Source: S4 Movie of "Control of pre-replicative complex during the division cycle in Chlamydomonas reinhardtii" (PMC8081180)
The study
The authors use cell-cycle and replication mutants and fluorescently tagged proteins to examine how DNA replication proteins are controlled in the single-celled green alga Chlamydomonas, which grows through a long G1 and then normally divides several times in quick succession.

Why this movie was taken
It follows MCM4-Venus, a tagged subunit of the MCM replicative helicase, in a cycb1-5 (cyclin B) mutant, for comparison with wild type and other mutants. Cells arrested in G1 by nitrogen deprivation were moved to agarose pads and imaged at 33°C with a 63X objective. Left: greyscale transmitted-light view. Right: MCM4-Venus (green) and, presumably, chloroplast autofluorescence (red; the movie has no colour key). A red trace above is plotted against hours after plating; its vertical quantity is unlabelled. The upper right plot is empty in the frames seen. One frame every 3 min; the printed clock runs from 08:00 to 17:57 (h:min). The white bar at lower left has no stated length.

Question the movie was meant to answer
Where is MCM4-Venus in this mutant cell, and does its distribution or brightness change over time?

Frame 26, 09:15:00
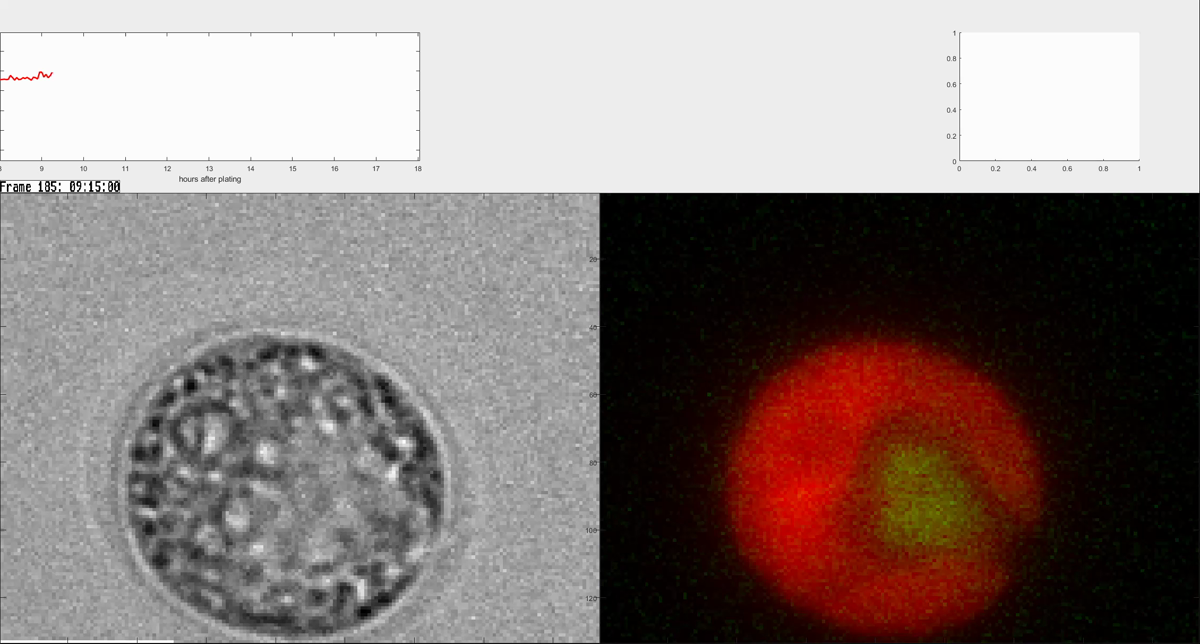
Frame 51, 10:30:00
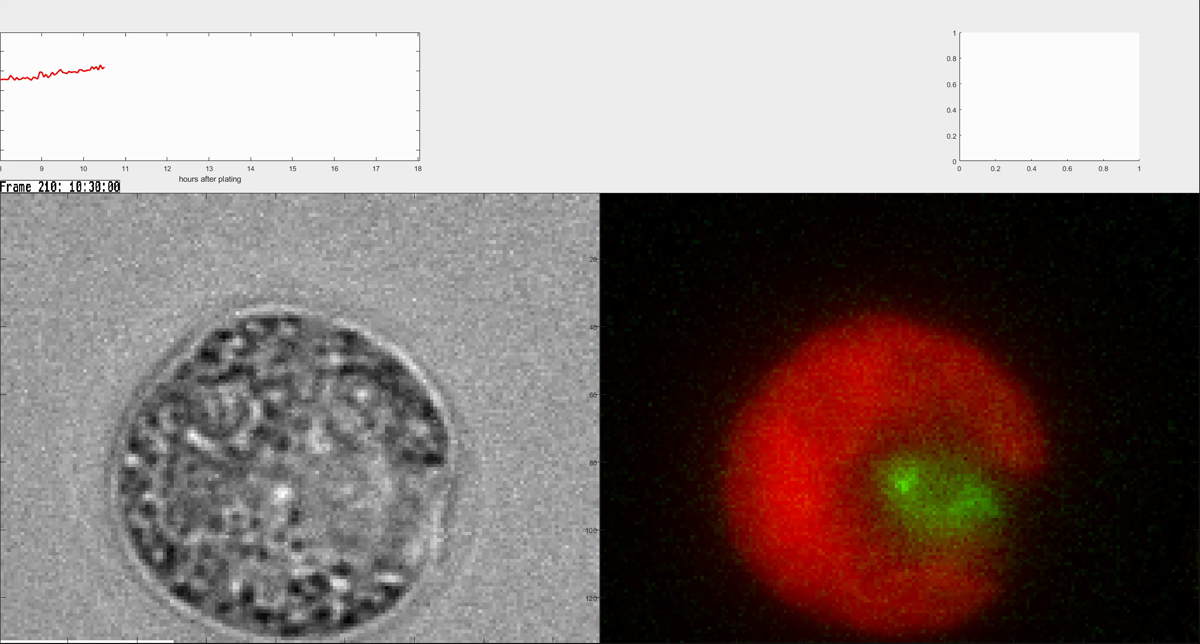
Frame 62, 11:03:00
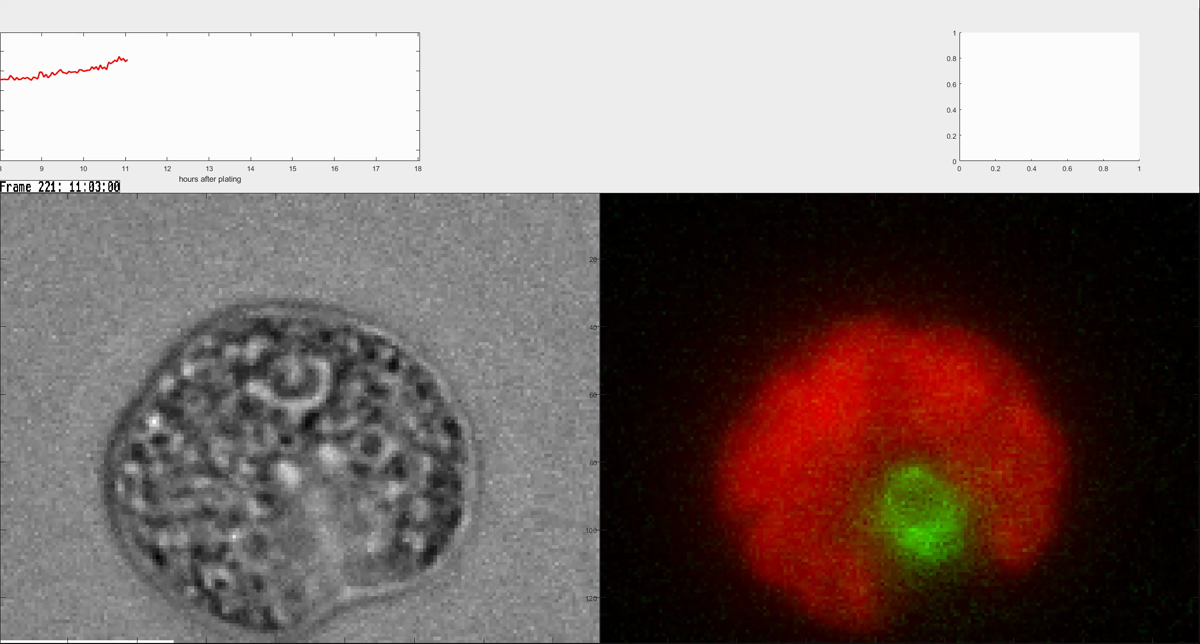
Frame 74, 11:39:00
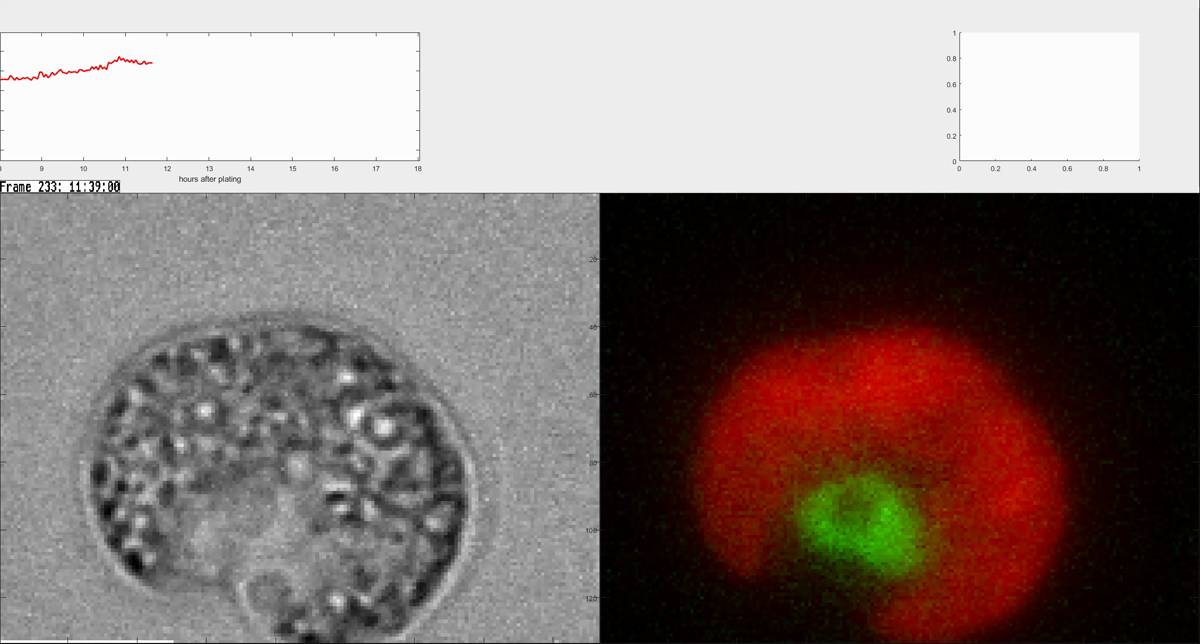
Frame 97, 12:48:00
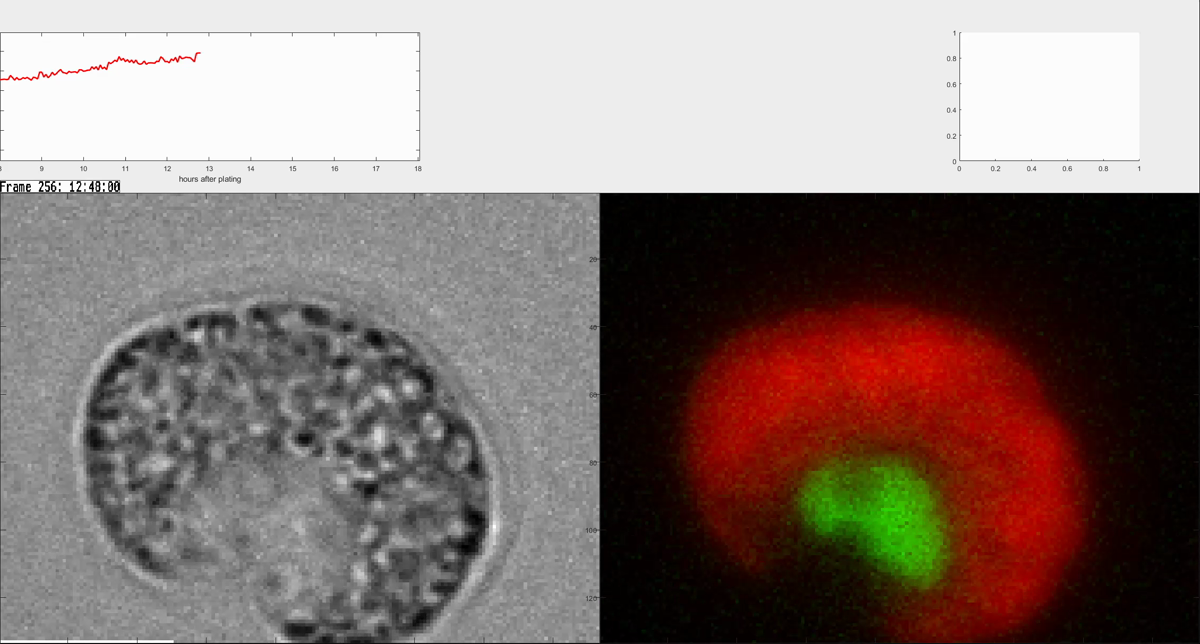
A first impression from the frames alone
A discrete, roughly quarter-turn rotation of the cell coincides with notch onset, without nuclear division. Frames: the pyrenoid and cup mouth hold nearly one orientation from 08:00 to about 10:48. They then swing together through roughly a quarter turn by about 11:39, and drift little until about 14:50. The flattening and indentation at the cup mouth appear during this turn, just after the MCM4 focus fades. Established: in many Chlamydomonas the protoplast rotates within the mother wall around the first division. Inference: this may be that programmed rotation, running together with notch formation despite loss of cyclin B, and not passive drift. If so, it is a third division-phase process that can be separated from mitosis. The earlier notes treated the turn only as a viewing nuisance.

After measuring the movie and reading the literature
One mutant alga cell makes a quarter-turn
One Chlamydomonas cell lacking cyclin B function turned as a unit by about 80-100 degrees, mostly within 18 minutes, while its division notch was forming; this resembles the quarter-turn known before normal division, but it was seen in only one cell, was not repeated in the other movies, and could equally be a mechanical slip.

What decides the meaning of this turn, a marked wall and more cycb1-5 cells, is missing here, and the nearest substitutes did not support a programmed cause. The turn itself is real, in 1 of 1 cells.

A Chlamydomonas cell carries a compass: the pyrenoid sits at the base of the cup-shaped chloroplast, and the cup opens to the anterior, where the cleavage furrow forms. In this cell the mouth sat at 20.0 ± 1.8° in frames 44-58 and 121.8 ± 3.8° in frames 70-137. Rotation of the transmitted-light texture, measured separately, gave steps of 17, 20, 20, 9, 7 and 6° from frame 60 to 66: about 80° in 18 minutes. Inner and outer bands moved together, so the body turned as a unit, while MCM4 stayed in one body. The two measures disagree in the first two hours, when mouth angle drifted and texture did not.

The notch comes first. The outline lost convexity before the turn (solidity 0.972 to 0.935) and lost more during and after it (0.907, 0.875).

A 90° rotation of the protoplast against its wall, after flagellar loss, is already stated for C. reinhardtii (PMC3273483), and cycb1 cells are known to form a notch without a spindle (PMC9448001). The size and stage of this turn fit that rotation, and the source paper neither mentions nor plots it, though Fig 6D shows the cell before and after.

Several results speak against reading it that way. The band just outside the chloroplast edge shifted 71°, nearly as much as the interior, though some stationary signal remained, so the whole cell may have rolled. The notch preceded the turn, the reverse of the published order. None of the four other movies that film the approach to division or arrest shows a discrete quarter-turn. The cdkb1 cell notched for hours without one. The wild-type cell in S1, filmed too late to show an earlier turn, made a slower 50° turn the other way during division.

My view: a slip of the dented cell under agarose is slightly more likely (about 48%) than programmed rotation (about 42%); the movie cannot separate them. Staining the wall, or following its flagellar channels, and scoring turn size and time against notch onset in dozens of cycb1-5, cdkb1-1 and wild-type cells would. Turns near 90° inside a still wall would support a step independent of cyclin B; scattered sizes, or a wall turning with the cell, would mean slip.

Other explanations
(1) Programmed pre-cleavage rotation of the protoplast, persisting in cycb1-5 (about 42%). For: a 90° rotation relative to the wall after flagellar loss is stated for C. reinhardtii (PMC3273483); the size fits (80-100°); it is abrupt and at division entry; cycb1 cells form a notch without a spindle (PMC9448001). Against: 1 cell; 0 of 4 repeats; the notch began first, whereas the published order puts rotation before furrowing; the rim band moved too. (2) Residual flagellar or gliding motion (about 6%): flagella normally resorb before division and none are visible; an 18-min smooth turn is slow for it. (3) Stage or agarose rotation, or a spliced frame (about 3%): intermediate angles are continuous, but no neighbour was in view to serve as a rotation reference, so pad rotation is not formally tested. (4) Only the chloroplast opening moving (<1-2%): excluded, since inner and outer texture turn together.

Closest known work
Nearest: PMC3273483 (opened) states that after loss of flagella the protoplast rotates 90° with respect to its wall, followed by the first cleavage furrow. Same size and stage; it describes normal cells, citing earlier work. What would remain new is only the live timing of such a turn in one cyclin B mutant cell, if it is that turn. PMC9448001 (opened): arrested cycb1 cells form the notch at the anterior microtubule focus with no pole splitting, spindle or furrow; same mutant and notch, no cell turn in the passages returned (its movies could not be checked). PMC6560780 (opened): daughter-protoplast rotation in Astrephomene embryos; a different event. PMC3859500 (opened): rotational asymmetry of basal bodies; not the same. Searches in checks returned no title or opening on this turn in cyclin or CDK mutants; older papers outside the open collection were not reachable.

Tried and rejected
Background phase correlation above the cell followed the cell's own halo, so it gives no agarose reference. Summed texture steps in S2 (+33°) and S6 (about -50°) disagreed in sign with direct before/after matching (-6° and +17°, broad peaks), and by eye the S6 pyrenoid barely moved, so neither counts as a repeat. A -26° step in S5 at frame 11 had correlation 0.2 and was treated as a mismatch. The texture tracker is therefore trusted in the main movie only because the mouth angle and the pyrenoid agree with it. One batch run ran out of memory after S1 and S2 and was rerun on S3, S5, S6 and S2. The rim-band test for a stationary wall was inconclusive and leans against one.

